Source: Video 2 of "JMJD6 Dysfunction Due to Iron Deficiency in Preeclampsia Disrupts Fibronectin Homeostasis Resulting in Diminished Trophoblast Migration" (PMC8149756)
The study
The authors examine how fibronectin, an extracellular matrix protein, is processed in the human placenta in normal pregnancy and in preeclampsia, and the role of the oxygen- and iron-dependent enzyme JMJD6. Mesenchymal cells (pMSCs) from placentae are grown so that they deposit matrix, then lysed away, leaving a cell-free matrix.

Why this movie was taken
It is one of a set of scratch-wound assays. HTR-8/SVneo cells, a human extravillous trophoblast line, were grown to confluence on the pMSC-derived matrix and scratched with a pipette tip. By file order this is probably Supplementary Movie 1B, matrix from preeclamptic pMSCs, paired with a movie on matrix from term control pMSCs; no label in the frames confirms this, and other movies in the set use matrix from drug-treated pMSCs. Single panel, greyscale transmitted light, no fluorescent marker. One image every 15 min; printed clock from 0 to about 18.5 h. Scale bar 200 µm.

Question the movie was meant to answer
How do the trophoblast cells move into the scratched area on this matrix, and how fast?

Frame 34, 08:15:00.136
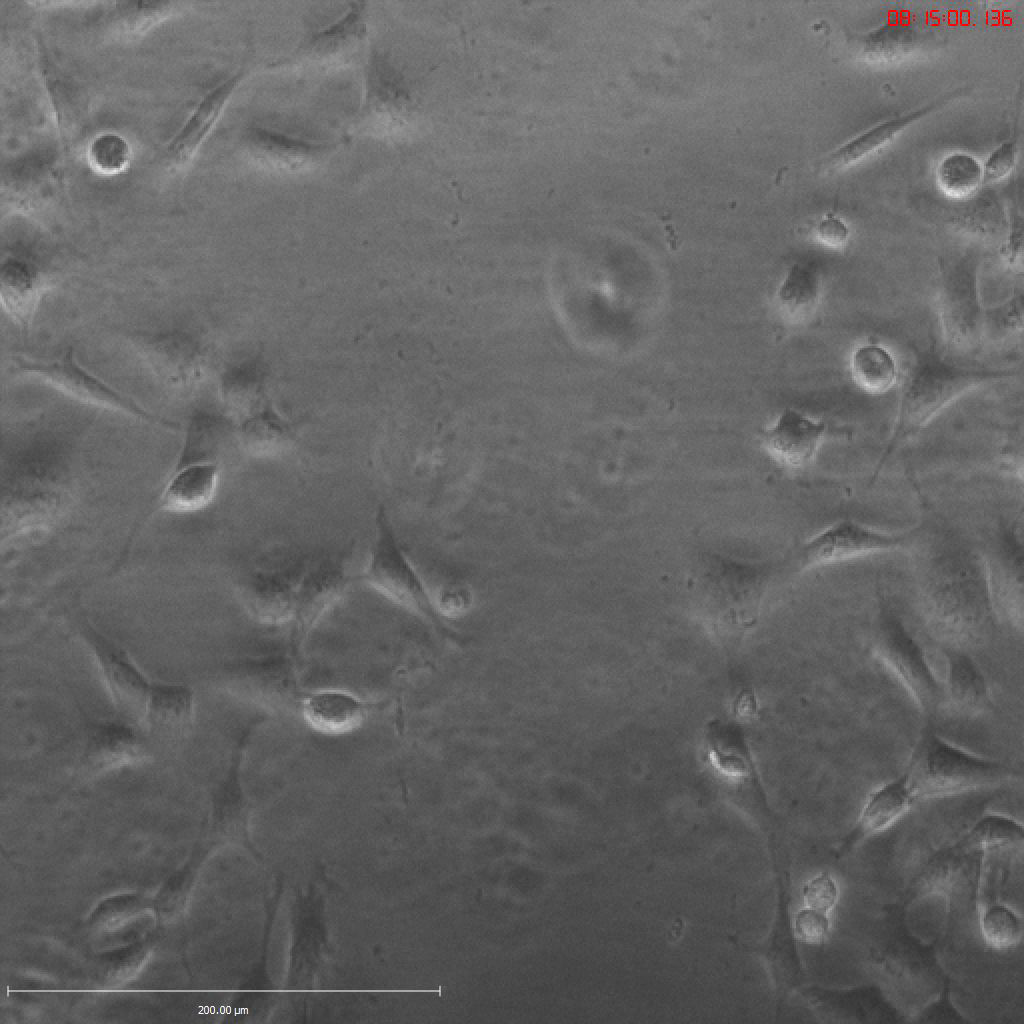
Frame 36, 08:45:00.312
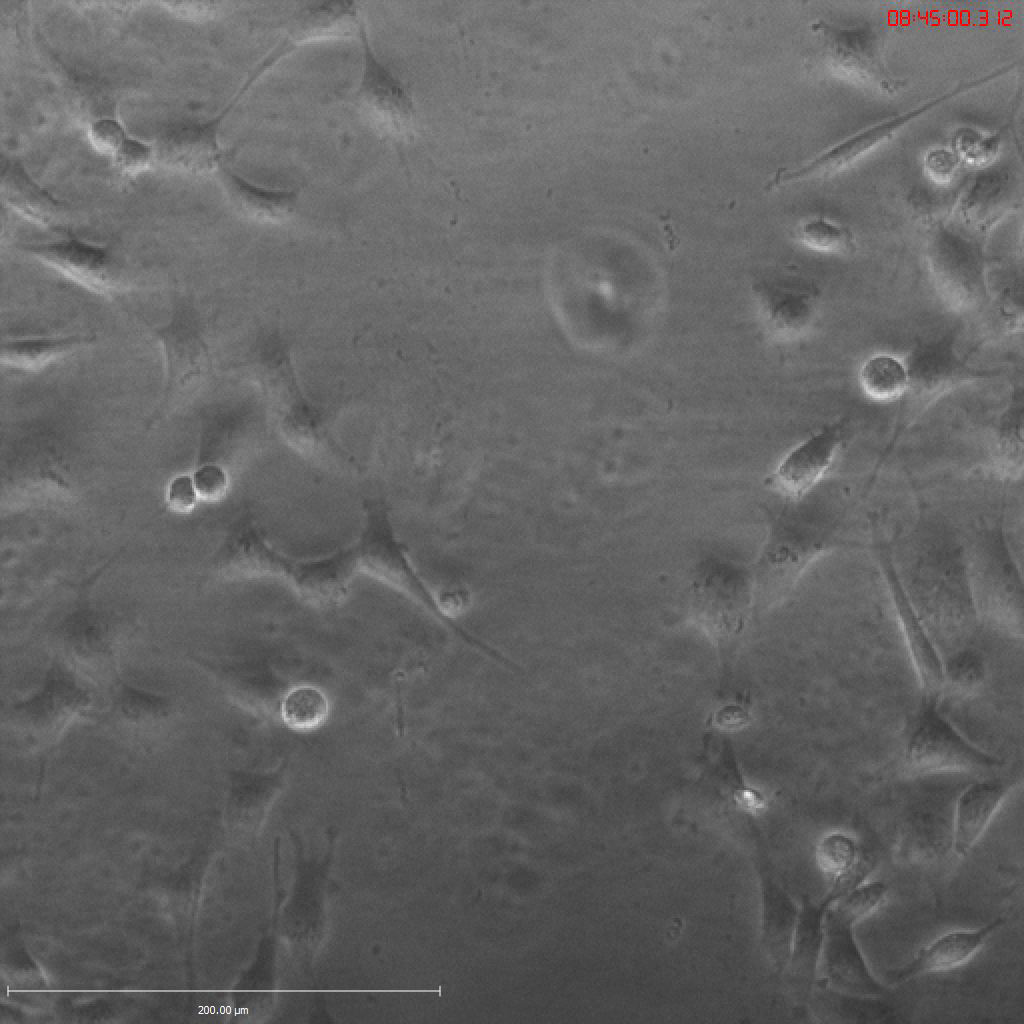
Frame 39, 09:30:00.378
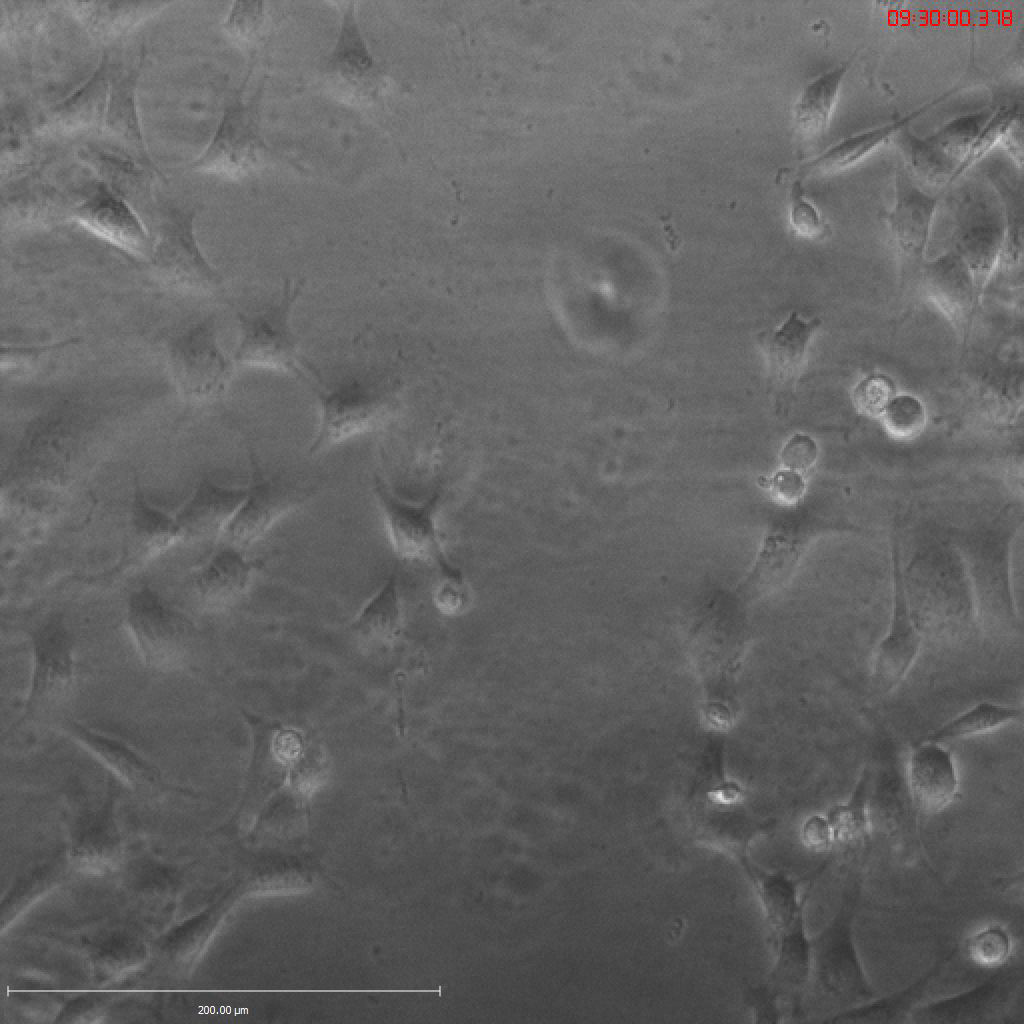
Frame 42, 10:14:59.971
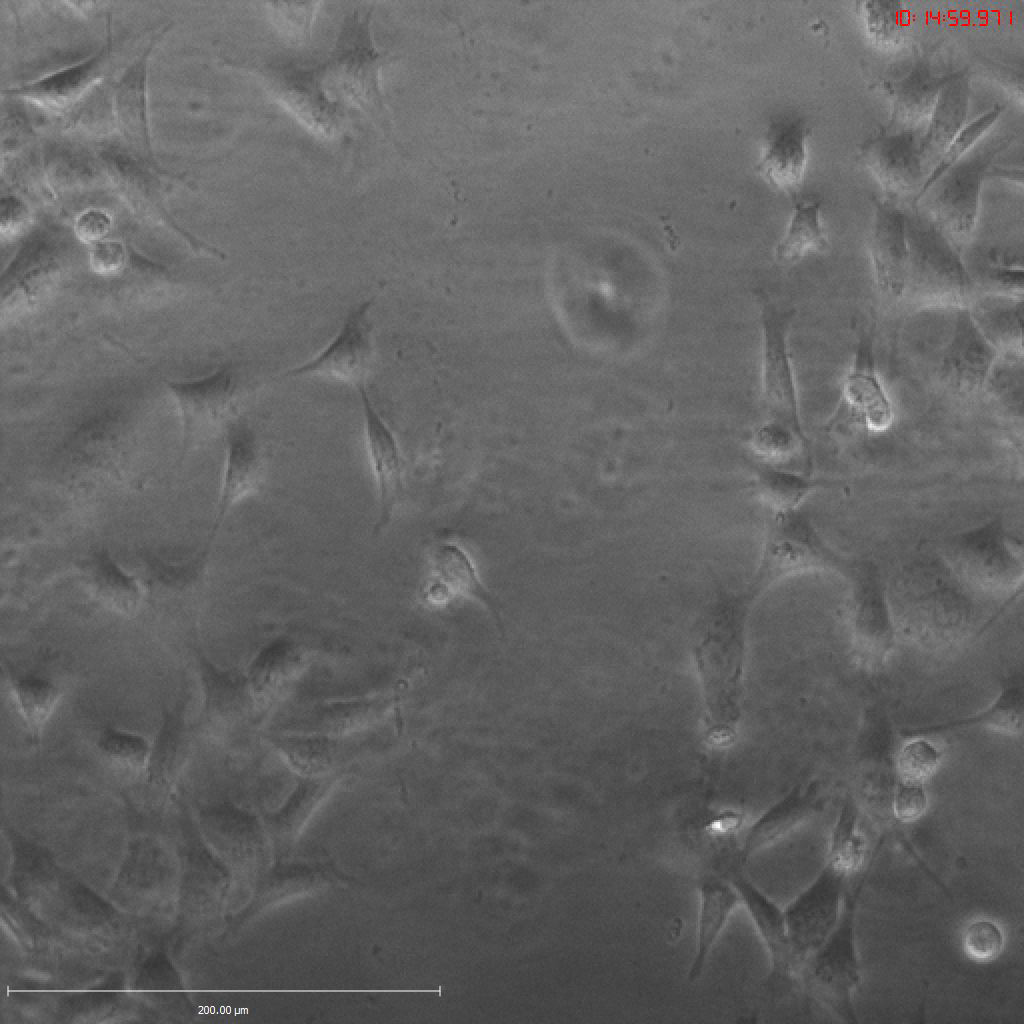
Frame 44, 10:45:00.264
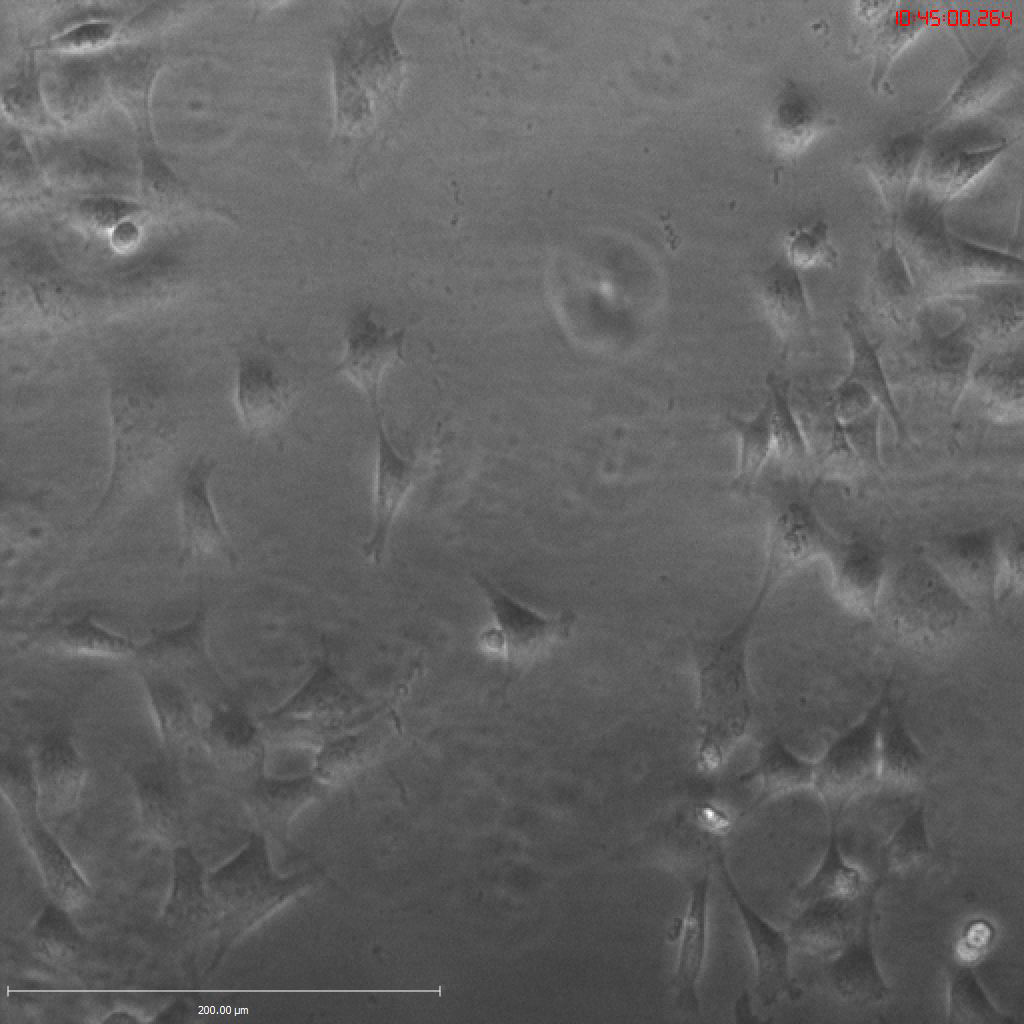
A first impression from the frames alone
A leading trophoblast reaches, captures and tows an inert round body, and one daughter keeps it after division. The body stays in one place, unspread, for about 8 h. The leader's process reaches it by 8:15-8:45, passes beyond it, then retracts to about its position by 9:15. From 10:30 the body travels with the leader through a roughly 40 µm surge, stays attached through rounding and division (13:30), and goes with one daughter, which turns back toward its own margin while its sister goes the other way. Capture by an adhesive or phagocytic protrusion with one-sided inheritance of the cargo is an inference; so is the idea that the cargo affects how the two sisters behave. Debris clearance by trophoblasts is known from other work, but unequal inheritance during wound migration is not part of the background.

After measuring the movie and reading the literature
Migrating placental cell drags a dead-looking body along
In one movie, one migrating placental cell drags a small, immobile, dead-looking body and, after it divides, one daughter carries the body for under two hours; clear dragging of debris is also seen in two of five sister movies, and nothing tested shows that the body affects the cells.

The tests that would establish capture, engulfment or an effect on the daughters (death stain, membrane or z imaging, pH dye, receptor block, faster frames, many divisions) cannot be run on this movie. What follows is one body, one carrier and one division.

A round body in the scratch neither spreads nor moves for eight hours (centroid SD about 0.5 um) while it shrinks and turns granular, as a dead or dying cell would. A cell from the left margin reaches it at 8:00-8:15, sends a process about 40 um past it and withdraws by 9:15. This did not drag the body: it moved 1.3 um in that step and 2.5 um in the next. Only after a cell rounds up beside it at 10:15 does it leave with that cell. Background is still and no frame repeats. Hand marks show several surges, one of 38 um backwards, rather than a single one. At frame 49 the body is not resolved, so a different object remains possible at about 10%.

The cell divides at 13:30. At 13:45-14:00 the body is a separate bump outside one daughter, which argues against earlier complete engulfment. That daughter carries it up and left to frame 62 while the sister goes right. After about 1.75 h identities blur in contact with another cell, and a bright body then travels up and to the right. So 'one daughter keeps it and turns back' is true only briefly.

Clear carriage of debris occurs in 2 of 5 other movies: a doublet carried about 70 um in Video 1 and a granule in Video 4. Shifts in Videos 5 and 6 are small and not drift-corrected, and Video 3 offered no test. One-sided passage of a single body was seen in 0 of 5; the one comparison division, in Video 1, seemed to share granules between both daughters, which also separated in opposite directions. A single particle can only go to one daughter, so one-sidedness needs no mechanism, and sister separation is ordinary.

The source text passages, Figure 7 and the supplement text use this assay only for closure rate. Nearest opened work is corpse gathering by astrocyte processes after a scratch, with one-daughter inheritance known in macrophage-like cells and trophoblast phagocytosis reviewed. The best reading is adhesion to, perhaps early efferocytosis of, a remnant: a single new example of known behaviour. Its one open point is that the body seemed to stay at the surface through mitosis.

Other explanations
1. Passive sticking, no phagocytic programme: about half of the main explanation; predicts surface position and pulling in both directions, both seen. Cannot be separated from early efferocytosis without markers.
2. Phagocytosis completed before division: about 15%. For: bright spot overlaps the rounded cell at 50-54. Against: discrete protruding body at 56-57; a bulging phagosome is not excluded.
3. The object after frame 42 is a different body, or a carrier bleb: about 10-12%. For: halo looks smaller at 44-46, and the big steps fall between 15-min frames. Against: nothing is left at the old place from 43, and a round body is beside the cell in nearly every frame.
4. Cargo makes the sisters behave differently: under 5%. For: opposite directions in 1 of 1 division. Against: in Video 1 the one comparison division, with granules on both daughters, also had the daughters separate in opposite directions; here the sister touches another elongated cell at 57-60. No set of cargo-free divisions was scored.
5. Drift or splice: rejected, under 2%.

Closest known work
Nearest: PMC3312890 (opened by passages). After scratch injury astrocyte processes adhere to dead cells, gather them to the body and engulf and store them; a neuron also pulls a corpse in with a process. Differs: non-migrating astrocytes; no inheritance at division in the passages read.
PMC2535564 (opened by passages). Dividing macrophage-like cells: all cargo can go to one daughter; beads segregate by chance; a single phagosome gives one-sided inheritance. Differs: professional phagocyte, internal cargo, no wound.
PMC11770964 (opened by passages). Review: invading trophoblasts phagocytose apoptotic epithelial and decidual cells. Differs: no towing or division imaging.
PMC1215515 (search hit only, not opened): mouse trophoblast erythrophagocytosis.
Left as new: one example, in a trophoblast line, of a surface-held remnant carried through mitosis to one daughter.

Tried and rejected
Drift and duplicated frames as the cause (rejected). The second background box failed in many frames because cells crossed it and was dropped. Halo radius after contact is contaminated by the carrier (4-13 px at frames 39-46, 3 px at 57), so it cannot show that it is the same body. Peak brightness was uninformative: 255 at mitosis, then 164-228 with no clear trend. Fate after frame 62: identity lost. Videos 5 and 6 counted as repeats in my first draft, now withdrawn because the shifts are small and not drift-corrected. Sister-track literature search gave nothing relevant.

